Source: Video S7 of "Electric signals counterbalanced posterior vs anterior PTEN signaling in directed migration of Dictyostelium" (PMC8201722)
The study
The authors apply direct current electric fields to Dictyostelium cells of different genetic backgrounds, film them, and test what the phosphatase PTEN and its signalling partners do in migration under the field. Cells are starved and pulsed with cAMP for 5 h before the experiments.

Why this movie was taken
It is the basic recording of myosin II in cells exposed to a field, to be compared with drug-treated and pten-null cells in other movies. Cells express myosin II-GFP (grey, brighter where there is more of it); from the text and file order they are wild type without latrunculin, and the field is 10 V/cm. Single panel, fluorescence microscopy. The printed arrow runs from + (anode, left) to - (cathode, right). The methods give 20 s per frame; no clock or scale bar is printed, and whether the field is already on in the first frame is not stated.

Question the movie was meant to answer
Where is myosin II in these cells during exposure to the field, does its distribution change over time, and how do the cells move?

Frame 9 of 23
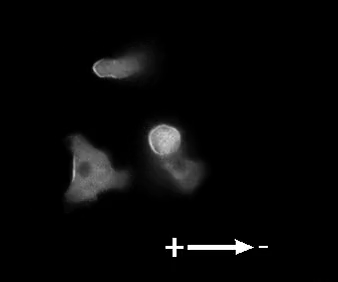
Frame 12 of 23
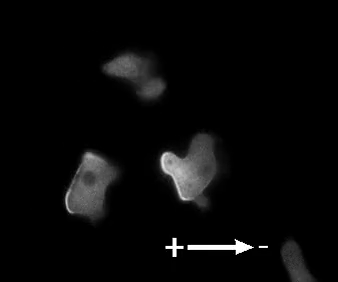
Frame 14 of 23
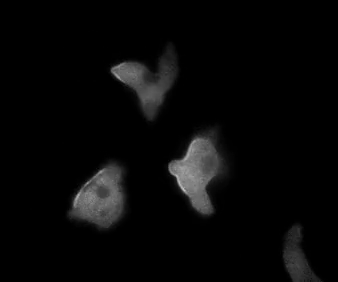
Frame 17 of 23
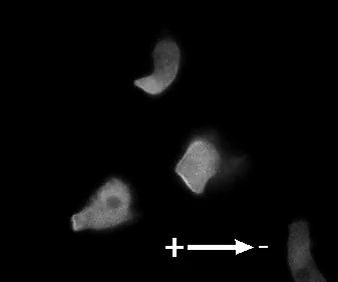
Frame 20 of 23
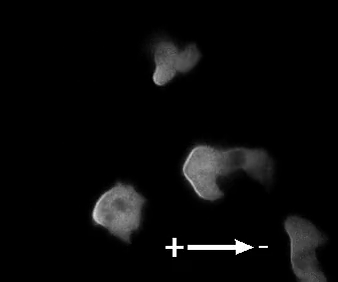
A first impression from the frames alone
Former fronts acquire rear-like myosin within 20-40 s, and the lower arms then withdraw. Seen: the middle cell's upper arm is nearly bare at frame 12 and lined along its anode-facing edge and tip at frame 13, and its lower arm gains a myosin-capped tip at frame 16. The upper cell's lower arm becomes lined at frames 15-16 and then shortens. Inference: fast front-to-rear conversion may settle competition between arms. The lined upper arm is not promptly withdrawn, so myosin gain may permit retraction without forcing it.

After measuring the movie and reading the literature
Myosin caps cell arms as they pull back
In seven of seven arms measured on three crawling Dictyostelium cells in an electric field, the motor protein myosin II appeared at the arm's edge within one or two 20-second frames; five of the arms were already shortening by then or shortened in the same frame, so the movie does not show that myosin comes first.

What this movie cannot test comes first: whether myosin causes an arm to be withdrawn. That needs 1-2 s imaging and arm fates in myosin-null, 3xAla, pten-null and no-field cells. The other five movies opened offer no fair case.

Dictyostelium crawling in an electric field often puts out more than one arm, and one must be given up. The first reader proposed that former fronts acquire rear-like myosin II within 20-40 s and that the lower arms then withdraw.

The fast change is real in these cells. The index of tip brightness relative to cell interior rose within one or two frames in seven of seven arms of three cells. The middle cell's upper arm goes from 0.63 to 1.07 between frames 12 and 13, without the sharper edges that refocusing would give. The third cell, not listed by the reader, has two bare arms through frame 11 and caps on both at frame 12. Two early gains are weak by number, because values near 1 also occur without a visible cap.

The order is mostly not as described. In five of seven arms shortening accompanies the clear gain or starts before it. The upper cell's lower arm is 6 pixels shorter at frame 15, before its clear cap at 16. The middle cell's lower arm had almost stopped two frames before its cap, then shortened 13 pixels in the frame when the cap appears.

Some measurements go the other way. That same arm's index rose from 0.72 to 0.91 two frames before withdrawal, and its anode flank was weakly lined one frame before. Two of seven arms gained myosin without shortening then: the middle cell's upper arm, lost slowly only after about 120 s, and the lower cell's lower arm. These two support the reader's second point, that myosin gain does not force prompt withdrawal. That it permits withdrawal is inference.

I favour one conversion, at about 65%: after an arm stops protruding, rear-type myosin binds and the arm shortens. A myosin-first trigger remains possible at 20 s sampling, and passive concentration may contribute.

The source paper agrees at population level: posterior pseudopods shorten largely before the myosin ratio rises (Fig. 4a), and its text credits rear myosin with retraction and lateral pseudopod suppression. Fig. 3 uses frames 6, 7, 18 and 20 of this movie, placing frames 12-17 at 400-500 s in the field, but follows no arms. In endothelial cells myosin also rises from retraction onset. What is left as new is a small single-arm record of familiar behaviour.

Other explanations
1. Myosin gain comes first and triggers or permits withdrawal (first reader), about 20-25%. For: the middle lower arm's early index rise and flank lining; the middle upper arm's gain about 120 s before its slow loss. Against: 5 of 7 arms shorten with or before the clear gain; the upper cell's lower arm and lower cell's upper arm shorten while bare; 2 of 7 are not promptly withdrawn.
2. Passive concentration, by shrinking cortex or binding to stretched actin, about 25% as a contributor. For: caps coincide with shortening in 5 of 7; PMC3192770 (abstract only) reports motor-domain preference for stretched rear actin. Against: 2 of 7 gained without shortening, though stretch could still act there. No test separates it.
3. Focus or arm thickness, about 10% for the main events. For: the upper cell refocuses at f12-13; a shortening arm inflates the index. Against: edge steepness is not raised for the middle cell at f12-13 and little at f15-16; bright rims are visible.
4. A direct field effect on anode-facing edges. Not separable: lined edges mostly face the anode and there is no no-field myosin movie.

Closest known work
Nearest opened: PMC8201722 (source): same cells; population-level rear myosin and posterior pseudopod shortening. Left as new: single-arm timing and fate in seven arms, including two capped arms not promptly withdrawn.
PMC11378911 (opened, passages): endothelial cells; myosin light chain is low in protrusions and early retraction and rises from retraction onset, after Rho. Similar order; different cell, minutes not seconds, no field.
PMC7725310 (opened, passages): about 4000 pseudopods; an extending pseudopod inhibits a second through cortical actin/myosin; STOP depends mainly on size; myosin II-null defects mild. No myosin imaging of arm fate in the passages read.
PMC7465517 (opened, passages): review; contractile cortex opposes protrusion and myosin is disassembled locally before a protrusion forms there. The reverse conversion.
PMC3192770 (abstract only): motor domain prefers stretched actin in the rear cortex.
Older GFP-myosin papers on retracting pseudopods and rear retraction did not appear in the searches; they are recalled leads and may already describe this.

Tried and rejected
Contour-wide rim/interior ratio: useful on rears but unstable at thin tips (one spurious 30.9) and it missed the visible lining of some frames (fraction above 1.25 was 0 for the middle cell at f14-16, including the f16 cap), so tip windows were used. Topmost/bottommost-pixel tracking jumped to a hazy out-of-plane projection at the middle cell's upper right. The upper cell's f3-6 spike was dropped because its window includes the body rear. A common refocus at f15-16, when three cells gain rims together, was tested and not supported. The pten-null control was abandoned because the S10 and S11 contents do not clearly match their labels. Corrected on review: my earlier statement that no arm gained myosin a frame before withdrawal was too strong.

